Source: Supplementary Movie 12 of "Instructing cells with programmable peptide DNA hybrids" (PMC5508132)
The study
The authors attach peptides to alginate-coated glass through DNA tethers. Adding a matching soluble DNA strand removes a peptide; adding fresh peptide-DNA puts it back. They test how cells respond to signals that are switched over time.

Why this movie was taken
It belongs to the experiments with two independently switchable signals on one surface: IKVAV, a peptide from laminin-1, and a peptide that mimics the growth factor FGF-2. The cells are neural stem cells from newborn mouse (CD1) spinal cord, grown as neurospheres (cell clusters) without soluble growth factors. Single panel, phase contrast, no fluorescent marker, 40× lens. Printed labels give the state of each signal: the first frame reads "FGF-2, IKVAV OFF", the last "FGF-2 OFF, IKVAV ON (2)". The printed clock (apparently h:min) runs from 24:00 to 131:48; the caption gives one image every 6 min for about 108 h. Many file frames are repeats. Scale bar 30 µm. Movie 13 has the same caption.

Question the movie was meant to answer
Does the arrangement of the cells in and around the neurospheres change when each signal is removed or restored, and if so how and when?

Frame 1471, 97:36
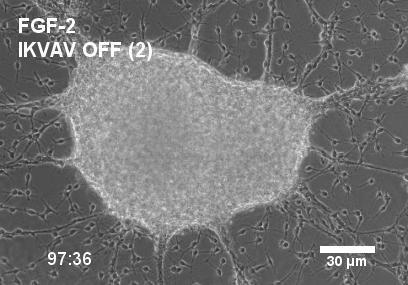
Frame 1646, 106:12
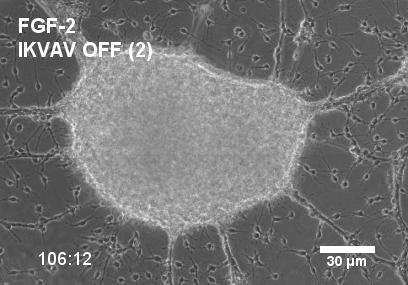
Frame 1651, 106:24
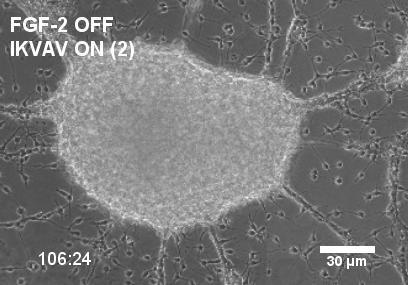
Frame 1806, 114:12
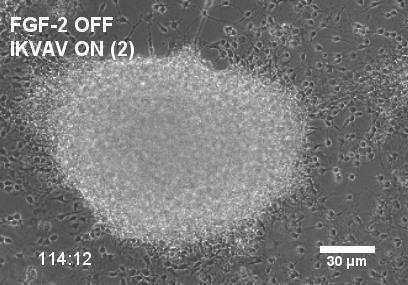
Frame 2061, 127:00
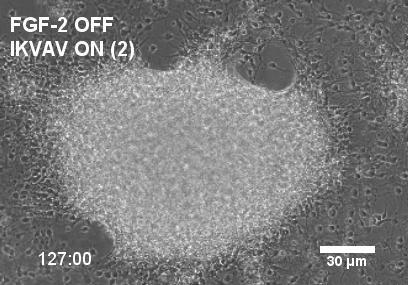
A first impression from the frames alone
A cable that appears lifted off the substrate outlasts in-focus cables after IKVAV returns. Seen: a cable at the upper margin blurs late in the second OFF period, and a blurred streak is still visible at 113:12–114:12. The in-focus cables at the lower end and lower inner flank have mostly dissolved by about 109:48. The nearby upper margin also stays taut longest. Inference: if blur means the cable hangs above the surface, it is an accidental internal control. Cells that cannot touch restored peptide would stay in a cohesive cable, while touching cells leave theirs. This would argue for contact with the surface as the trigger, against a medium change or soluble factor acting on all cells.

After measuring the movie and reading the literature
Blurred cell cables outlast in-focus cables after switching
When the sticky peptide was restored, neural cell cords in focus with the surface loosened over about two to six and a half hours, while two blurred cords (one in each of two movies), apparently hanging above the surface, stayed whole for about eight hours and loosened only after coming into focus.

What cannot be tested here comes first. There is no z-stack to measure height, no cut cable to separate contact from tension, and no mock medium exchange.

When the adhesive peptide is withdrawn, the neural cells pull together and the strands between them tighten into cables. In this movie one cable above the upper margin blurs gradually from about 100 h, while single cells beside it, and even in the same spot, stay sharp. The simplest reading is that it has been pulled off the glass.

IKVAV is restored and FGF-2 removed at 106:24. Five in-focus cables or groups loosen into crawling cells at varied times: the lower-end and right-flank ones by about 108:48, the lower inner-flank, upper-middle and left ones by about 111:12-112:24 (timed by eye). So 109:48 is too early for several. The blurred cable remains a faint streak for about eight hours. Its edge gradient is mostly 6-8 grey levels per pixel, against 22-32 for an in-focus cable. At its faintest this does not exceed random lines in the field, so the kymograph and images carry its persistence.

The telling step comes just after the first reader stopped. At 114:24 the cable comes into focus (gradient 22, then 31), and within about an hour it fans out into single cells. Surface cells keep the same sharpness and the frame does not move.

Movie 13 repeats this: one lower-left cable blurs during OFF, stays blurred until about 114:00, sharpens at 114:12-114:24 and then loosens, after its in-focus neighbours. Its sharpness score rises from 16 to about 30, though passing surface cells had pushed it to 26 earlier. Movie 10 is a partial case: the in-focus outer end disperses before the blurred inner thread.

So 2 of 2 fully followed blurred cables went from blurred and whole, to sharp, to dispersed. This speaks against a soluble effect acting alike on all cells. It does not prove contact is the cause. The cluster edge holding each cable spreads shortly before landing, so tension falls too. The two landings are 12 minutes apart by the clocks, so the fields may share a dish. FGF-2 leaves at the same switch. A sharp-edged stalk in Movie 13 survived the earlier ON period with FGF-2 present, and some compact surface groups in Movie 10 did not disperse, so contact alone is probably not sufficient.

The source passages and figures examined (Fig. 4, Supplementary Figs 17 and 19) do not describe this; the published stills skip the interval. Competition between surface adhesion and cell cohesion is familiar. What is left as new is the delay and its order.

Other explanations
1. Tension release: edge spreading slackens the cable, which both lowers and loosens it. For: the base spreads just before landing in both cables. Against: some in-focus cables loosen while the cluster edge they join is still taut. About 0.25; compatible with contact.
2. Spatial wave: that side simply responds last. For: the upper margin near the Movie 12 cable is last to spread. Against: in Movie 13 in-focus cables a few tens of pixels away loosen hours earlier. About 0.1.
3. Refocus or focus drift: constant surface-cell sharpness and no frame shift speak against it. Below 0.03.
4. Medium exchange or soluble factor acting alike on all cells: disfavoured, since the blurred cables in the same medium did not disperse for about 8 h; a factor that acts only on cells touching the surface is not excluded, and FGF-2 removal is one candidate. About 0.1.
5. The blurred cable is thin and cell-poor, so there was little to disperse until cells moved in: possible for the middle stretch in Movie 12, less so for the cell-filled clump in Movie 13. About 0.1.

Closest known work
Nearest opened: PMC5508132 (source, opened in passages and figures): same reversible regrouping and migration; it does not separate suspended from attached cables. PMC10724447 (opened in passages): DNA-switched RGD attaching and detaching stem cells; same switch logic, no cables in the passages read. PMC8918985 (abstract only): 'non-sticky' cells form bridges between leader and follower keratocytes; similar bridges, no signal switch or landing mentioned. PMC5340403 (abstract only): adhesion-cohesion balance hypothesised for liver organoid assembly. PMC11285874 (abstract only): aggregate spreading on adhesive micropatterns. Five title-and-abstract searches found no report of blurred or suspended neural cables outlasting attached ones after a switch. Left as new: the delay and its order in two cables.

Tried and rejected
Global refocus or frame splice at landing (rejected). Fixed-box sharpness before about 110 h: contaminated by surface cells, so profiles and kymographs were used. First Movie 13 box overlapped the printed clock and showed no clean rise; replaced. 109:48 as the time for all in-focus cables (rejected). First ON switch as a second test: the Movie 13 stalk did not disperse (counts against sufficiency; its height is unclear). Contact alone as sufficient: not kept.

